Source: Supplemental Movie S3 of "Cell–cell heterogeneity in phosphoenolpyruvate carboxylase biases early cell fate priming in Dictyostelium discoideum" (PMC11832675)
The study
The authors disrupt the PEPC gene in the social amoeba Dictyostelium, then use fluorescent reporters and mixed-strain development to ask whether the enzyme matters when starved cells gather and become prestalk or prespore cells.

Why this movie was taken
It is a mixing (chimera) experiment. PEPC-null cells (pepc-, green, act15p:GFP) and parental wild-type Ax2 cells (magenta, act15p:mCherry; the methods call the red label RFP) were mixed 1:9 and left to develop on water agar. Both labels are constitutive: they show which strain a cell belongs to, not its cell type. Four panels: top left, both colours plus transmitted light in grey; top right, both colours; bottom left, green only; bottom right, magenta only. The printed clock (hours:min, apparently since starvation) runs from 08:00 to 14:39 over 400 frames, about 1 min apart. Scale bar 200 µm.

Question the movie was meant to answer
Where are the PEPC-null cells relative to the wild-type cells as the mixed population develops, and does this change with time?

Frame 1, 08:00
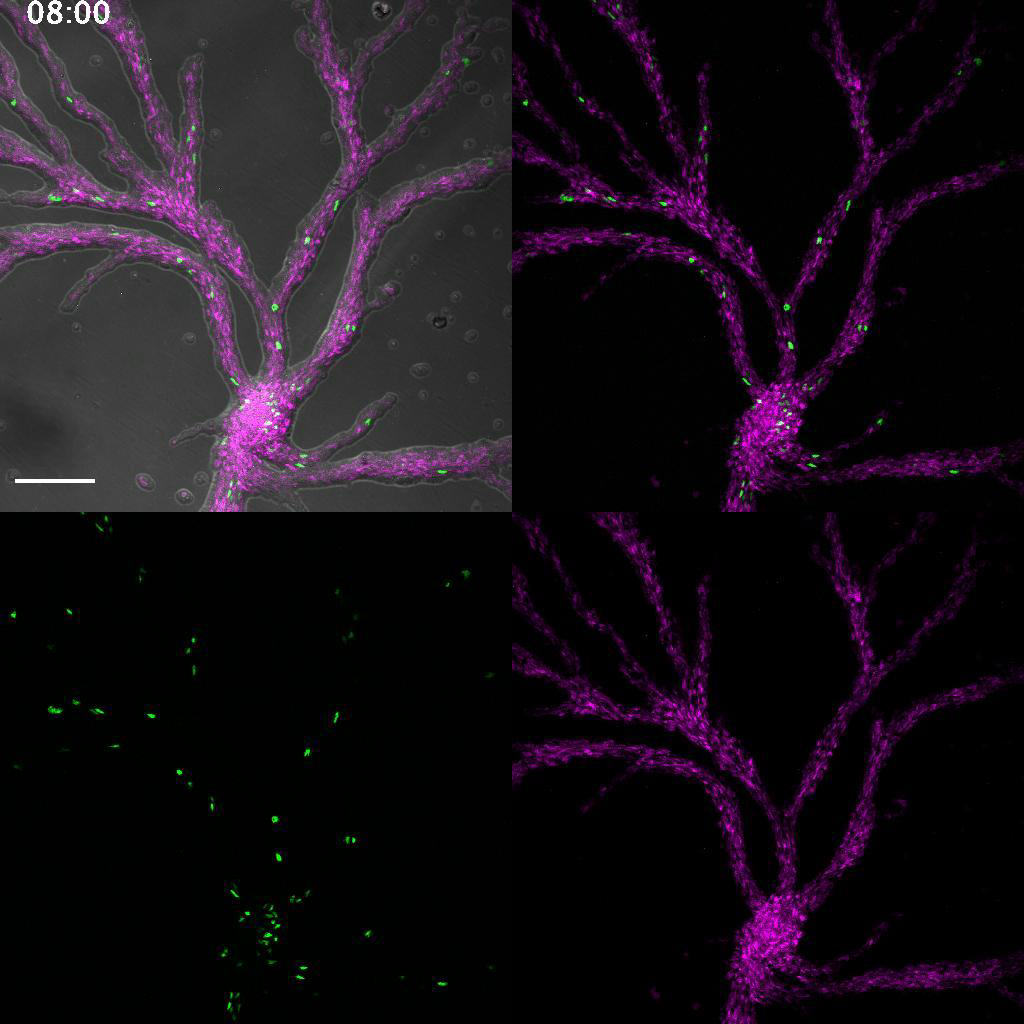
Starved Dictyostelium amoebae are gathering from single cells into one multicellular body. In wild-type development, cells detect cAMP, relay it outward in waves and crawl toward its source, adhering head to tail in streams. The streams feed a mound, where cells become prestalk or prespore and sort, with prestalk cells forming the tip that leads the later slug. PEPC normally fixes bicarbonate onto phosphoenolpyruvate to make oxaloacetate, refilling the TCA cycle. Mixing pepc- cells as a minority among Ax2 cells tests whether the mutant takes up normal positions when its neighbours are wild type. Because both reporters are constitutive, they mark strain, so a cell's fate can only be inferred from where it goes.

At 08:00 the population is in late streaming: branched, multi-cell-wide streams converge on a compact, mCherry-rich aggregate. GFP-marked pepc- cells are scattered singly or in small groups along most branches, many elongated along the stream axis like their Ax2 neighbours, and a number are already inside the aggregate. The mutants can therefore join streams and reach the centre, at least among wild-type cells, which could be supplying signals they lack. The aggregate shows no tip and no clear segregation of the strains, giving a largely intermixed starting point.

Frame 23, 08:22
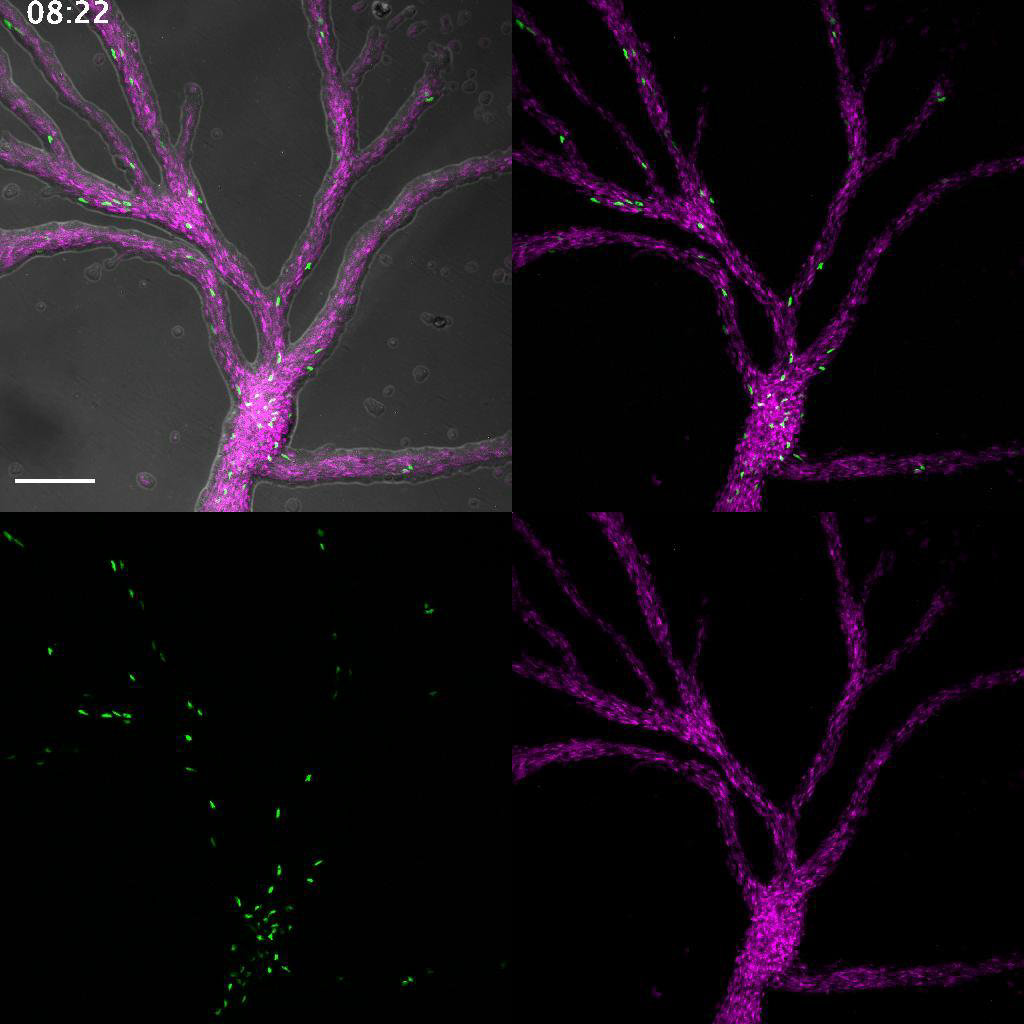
Streaming cells keep feeding the central aggregate, and the pepc- cells travel inward with them. Several GFP-marked mutants can be followed toward the centre; two in one upper stream each advance about 170 µm in 22 min, roughly 8 µm/min, while keeping their spacing. This suggests that they crawl in step with their Ax2 neighbours, although being partly carried by adhesion and the surrounding flow would look similar. Mutants in some other streams advance more slowly, so the pace probably depends on the stream and the position in it.

Short side branches near the aggregate empty as their cells merge into the main streams or the centre, while most larger streams persist. The aggregate broadens and lengthens into the stream below it, and the GFP-marked cells inside it become more numerous. Ax2 cells arrive too, so this need not mean enrichment. The mutants remain scattered with no tip in view, so entry into the aggregate has preceded any visible sorting.

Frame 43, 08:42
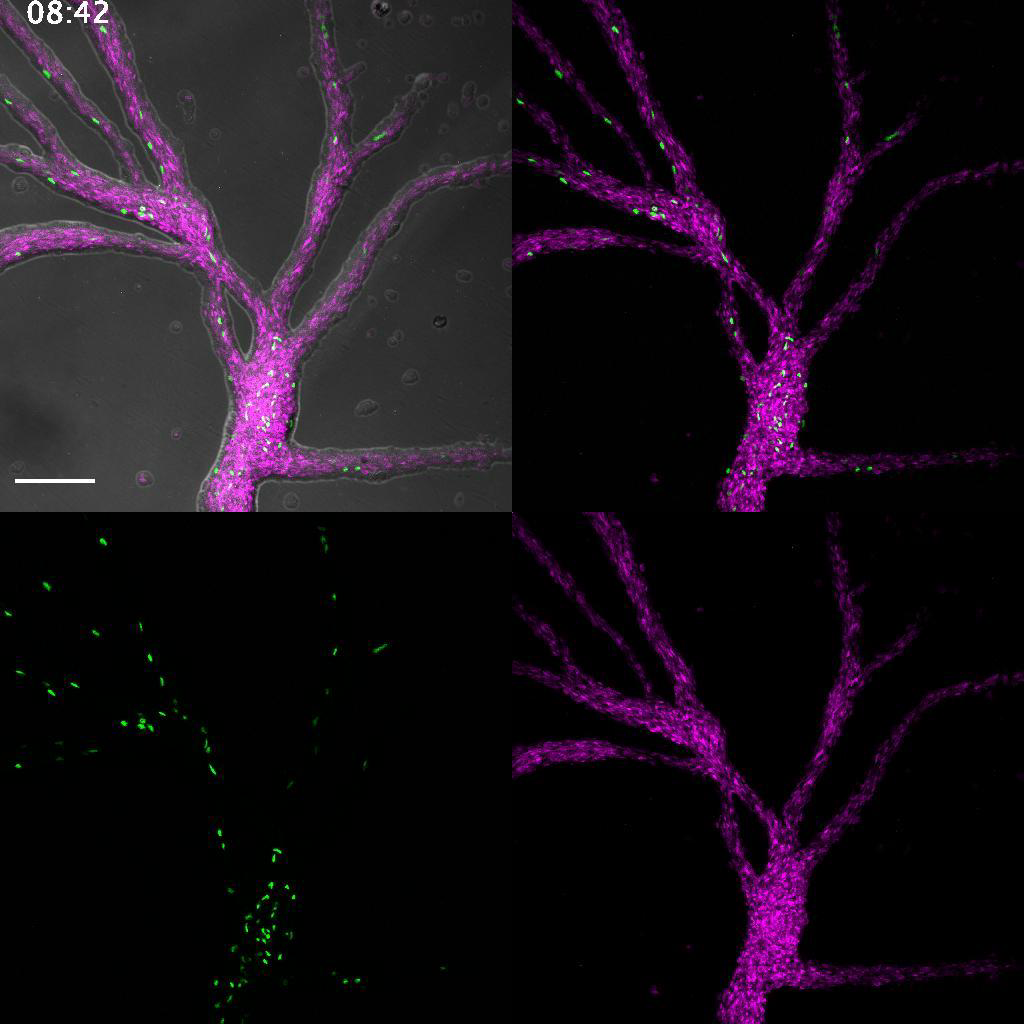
The aggregating population is consolidating its streams. The curved stream beside the upper trunk has touched and joined it, so its cells can now take either of two paths around a shrinking gap, and the old outer path has thinned. Head-to-tail and side-to-side adhesion probably lets touching streams merge. The junction above has swollen with Ax2 cells, perhaps because several inflows meet one narrow outlet, though a secondary cAMP source is possible.

The pepc- cells follow this traffic at paces that differ between streams. Several move inward about 140–160 µm in 20 min (7–8 µm/min), close to the earlier pace, while one in the upper side stream of the aggregate covers about 260 µm (13 µm/min), overtaking slower mutants. A row entering the swollen junction advances less and bunches, with some cells looking rounder; because Ax2 cells accumulate there too, crowding is a likelier cause than a mutant motility defect. The aggregate grows up into the stream bases while the streams on the far side thin. Mutants remain spread through it, with no tip or consistent segregation yet.

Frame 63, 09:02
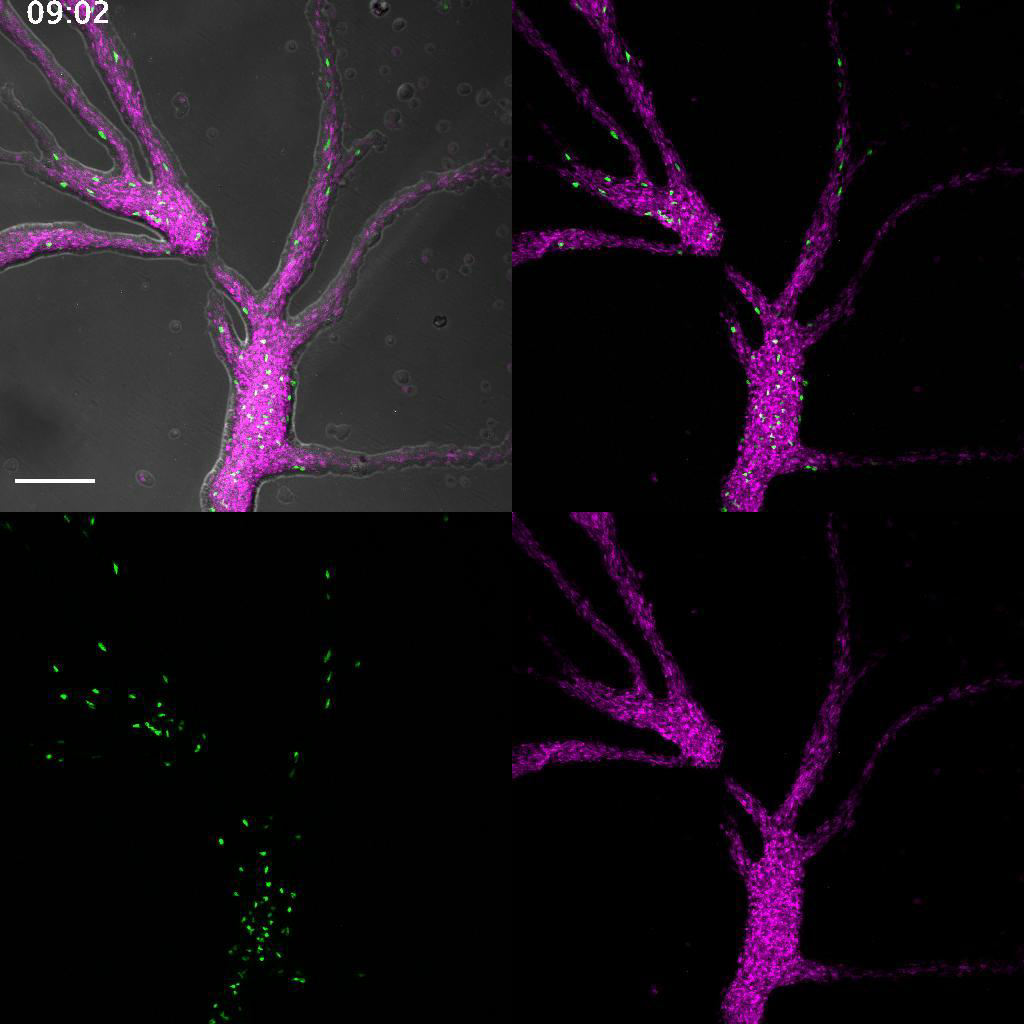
The streaming network is breaking into two groups. The outer path around the gap lets go of the upper junction first; its remaining cells drain toward the aggregate. The main bridge then thins to a few cells and, by 09:02, its mCherry-labelled cells part. Downstream cells keep moving to the old centre while those in the junction stay put behind a blunt, dense margin. An outlet running empty fits a simple bottleneck poorly, so I now favour the junction becoming its own collecting centre, probably with its own cAMP source, although weakened adhesion could also snap the bridge. In other work, secreted counting factor promotes stream breakup by reducing adhesion and altering motility.

The break lies in a stretch with few pepc- cells, so a local mutant effect is unlikely. Mutants clustered in the junction creep only about 40 µm, whereas a pair in the lower side stream covers about 140 µm (7 µm/min). Both groups retain scattered mutants, with no tip or consistent sorting.

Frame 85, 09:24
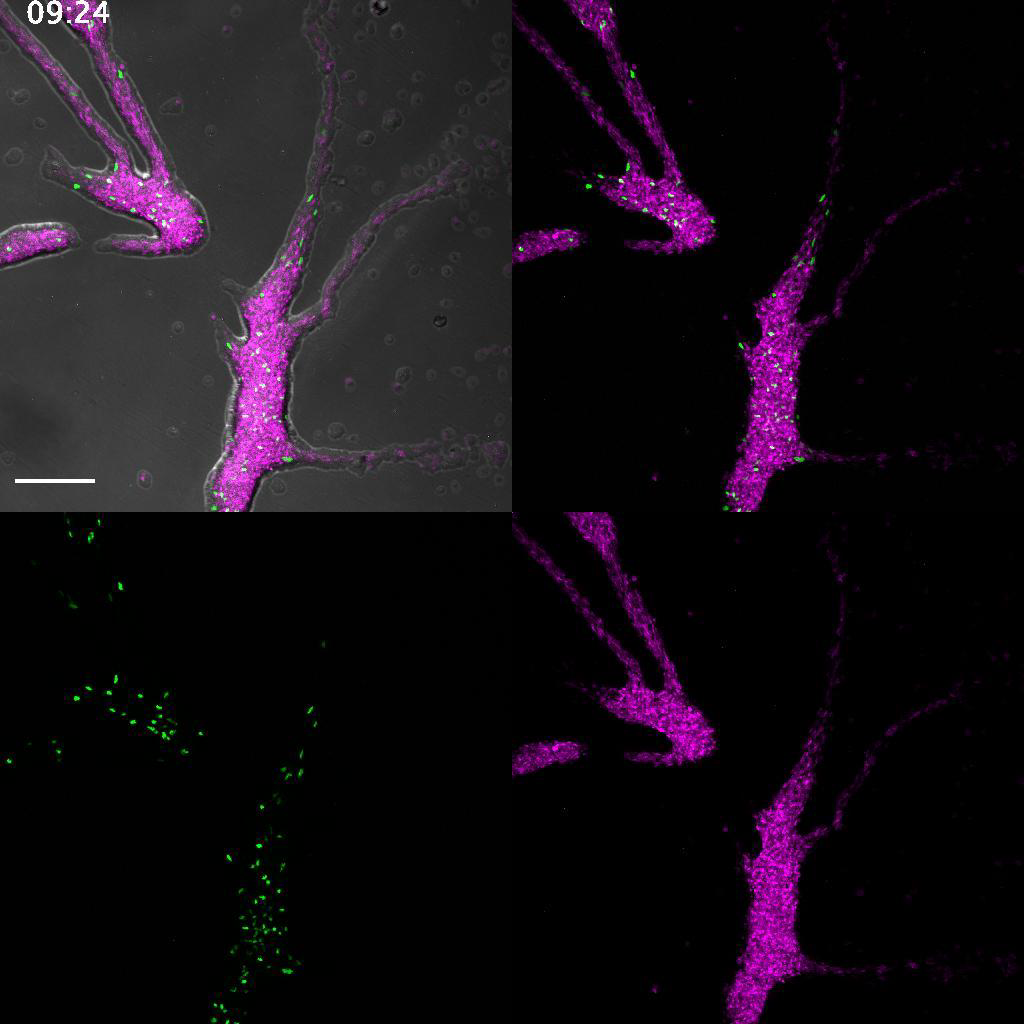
The population is dividing into more separate collecting groups. Cells in the broken bridge are drawn back into the main aggregate, leaving short spurs, while the junction stays in place and takes in its smaller side streams. Because it gathers cells without an outlet, the own-centre reading gains support, though its cAMP source remains unseen. A second break follows in the stream below it: the cells thin to a strand by about 09:15 and part at about 09:17 to 09:20, leaving a stub on the junction and a blunt outer fragment. Falling adhesion or competing cAMP sources could explain this.

The main aggregate's far streams run nearly empty. A pepc- cell trailing in the upper one covers roughly 340 µm in 22 min, about 15 µm/min, then nears other mutants at the stream's base. That is about as fast as the quickest mutant seen earlier in this same stream, and it passes a dim mutant moving at only about 6 µm/min. Mutants can therefore move quickly, and their pace varies from cell to cell even within one stream. In the junction, most mutants lie behind the blunt front, which may only reflect arrival order. They remain scattered through the main aggregate, with no tip or clear sorting.

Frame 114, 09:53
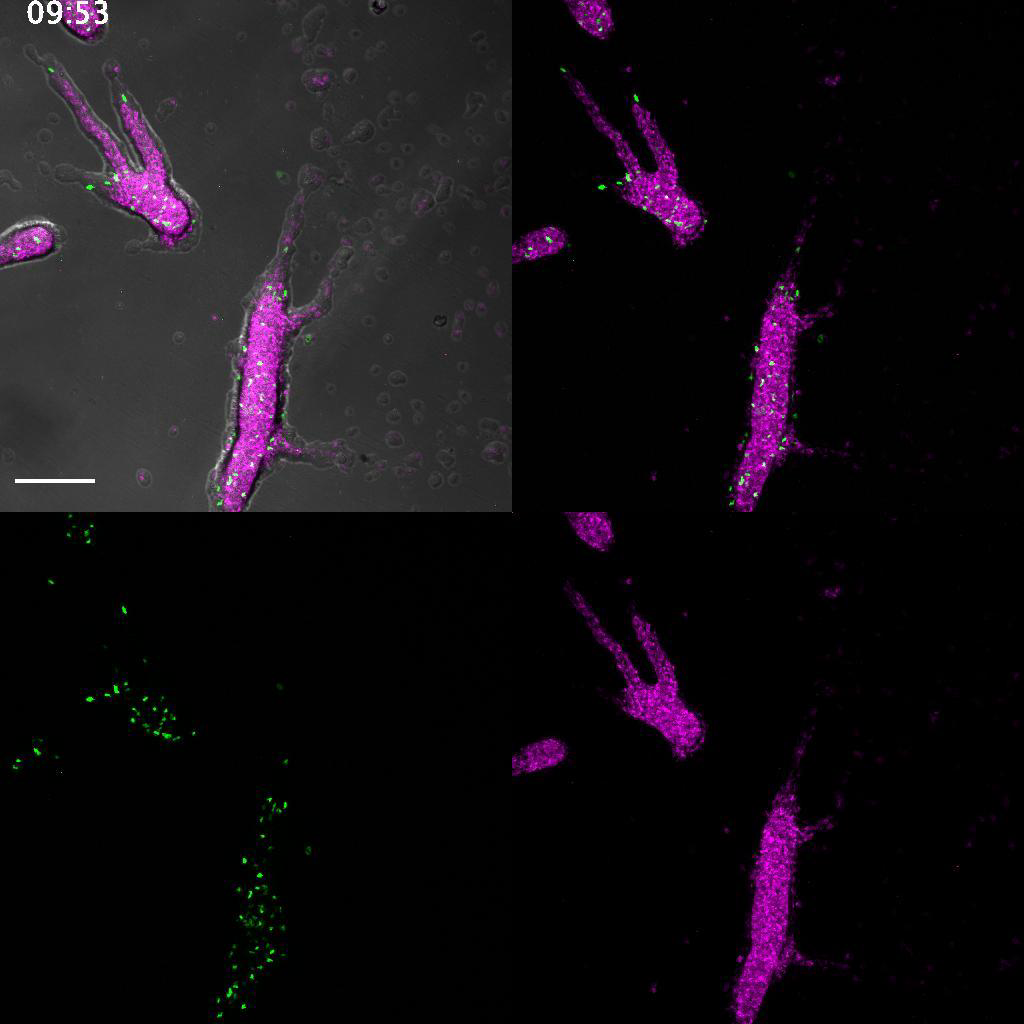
The system is shifting from gathering cells by streaming to compacting separate groups. The main aggregate absorbs its spurs and narrows from roughly 125 to 100 µm with smoother flanks, probably through tighter adhesion and piling upward, though cells could also be leaving along its axis. Its far streams shorten and their outer ends break into clumps and single cells. The junction draws in its hooked front, while one of its feeder streams separates from a blunt outer group by about 09:43. It keeps shortening arms around a dense core, as expected of an independent centre.

Several pepc- cells now sit at the trailing tips of these arms. One advances only about 60 µm in 29 min, whereas another in the main aggregate's upper stream covers about 115 µm in the last 19 min (6 µm/min). A mutant also remains outside the aggregate's flank. Some mutants therefore lag, but late arrival or chance could explain this, and Ax2 cells are left behind too. Most mutants remain scattered within the groups, with no tip or clear sorting.

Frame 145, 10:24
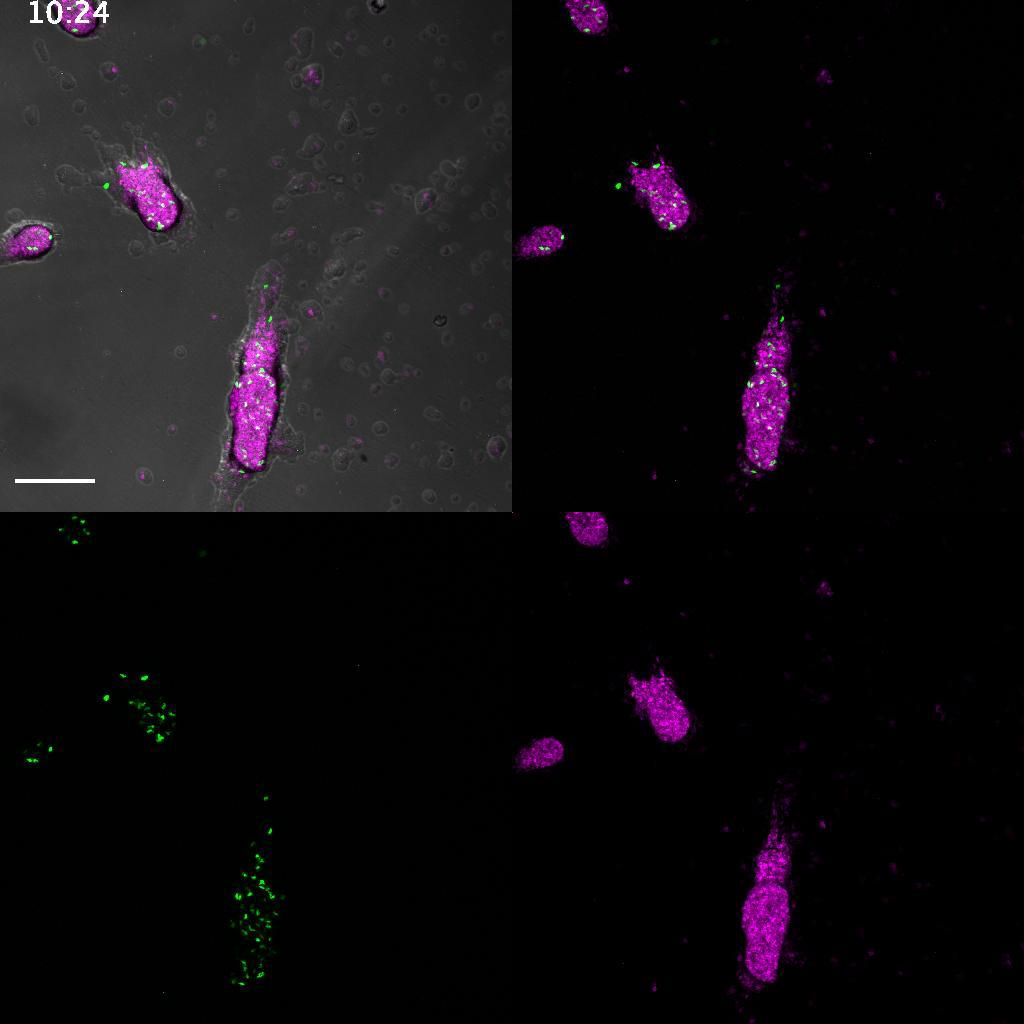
Both main groups are now contracting into compact, mound-like masses. The large aggregate draws in from both ends: its lower end pulls up into view, leaving a few stragglers, and its side streams are largely cleared. This weakens my earlier suggestion that it narrowed because cells were leaving along its axis. From about 10:14 its lower part becomes a smooth body roughly 250 µm long and 115 µm wide, with a waist separating it from the incoming tail. The waist could mark a mound doming up ahead of late arrivals, or the start of a split.

The junction absorbs its arms. The pepc- cell at the tip of its longer arm covers about 300 µm in 31 min (9–10 µm/min), so trailing there did not reflect poor motility. Another mutant beside the junction gains only about 40 µm and stays outside. Mutants occur throughout the large body, with some gathered at the waist and lower margin. That could be early sorting or delayed entry; no tip is visible to decide.

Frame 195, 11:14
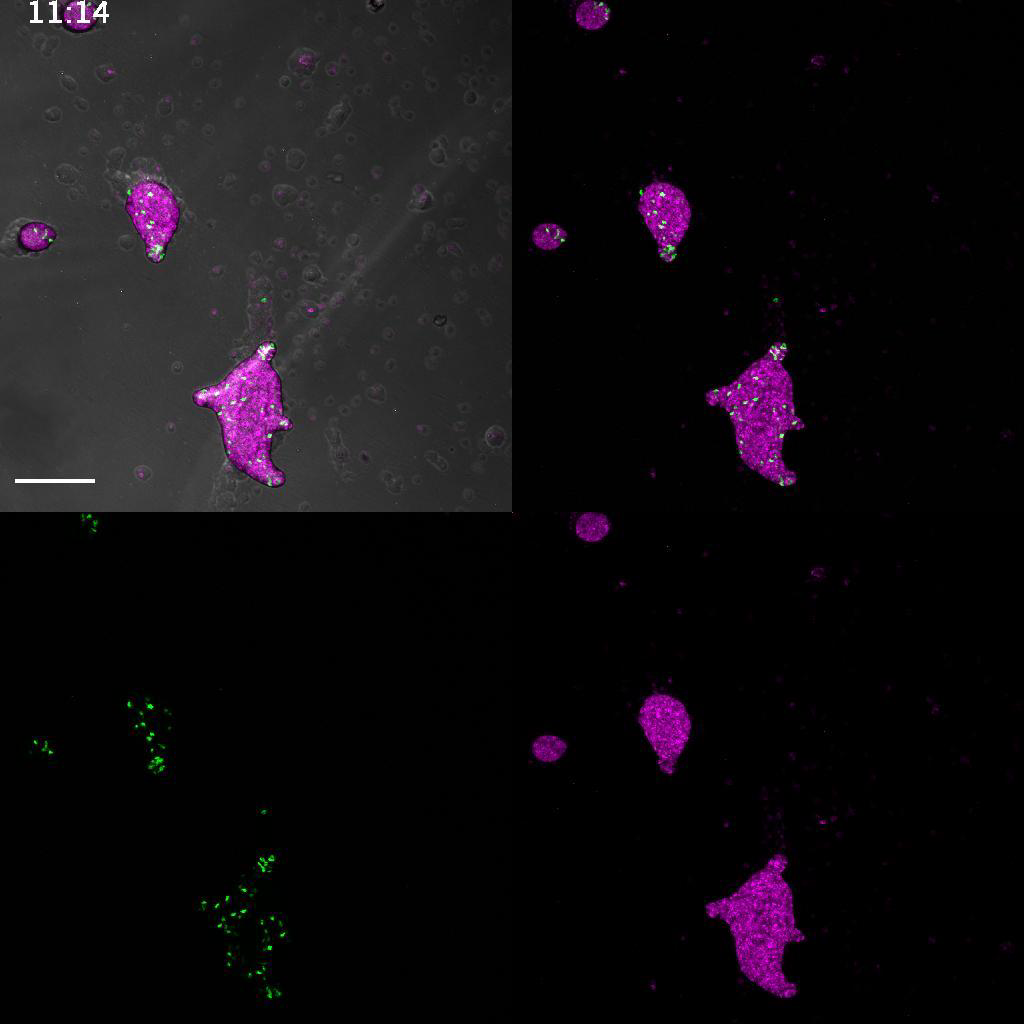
The mounds are forming tips, and the pepc- cells are sorting into them. In the former junction sorting starts first: by about 10:40 its leading quarter holds nearly half of its GFP signal, and mutants line the leading margin while the outline there is still smooth. A tip then pushes out at that spot from about 10:50 and reaches roughly 50 µm wide. In the large body the waist fills in by about 10:45 as the tail enters, favouring late arrivals over a split. Small bulges appear from about 10:35 on its left flank and lower end, and four blunt projections stand out by 11:14. In other work, a tip normally suppresses rivals (PMC3488011), so none has yet become dominant here.

Mutants concentrate in the junction's tip and in the large mound's upper tip, far above their tenth of the mix; the lower tip holds a smaller group and the left and right ones few. Late entry could supply the upper tip, but hardly the junction's, which lies opposite its last-entering arms. Movement of mutants toward prestalk positions is therefore likely, although fate is not shown. Many mutants remain in both bodies, so sorting is partial. The straggler beside the junction reaches its flank, whereas one in the old tail stays behind.

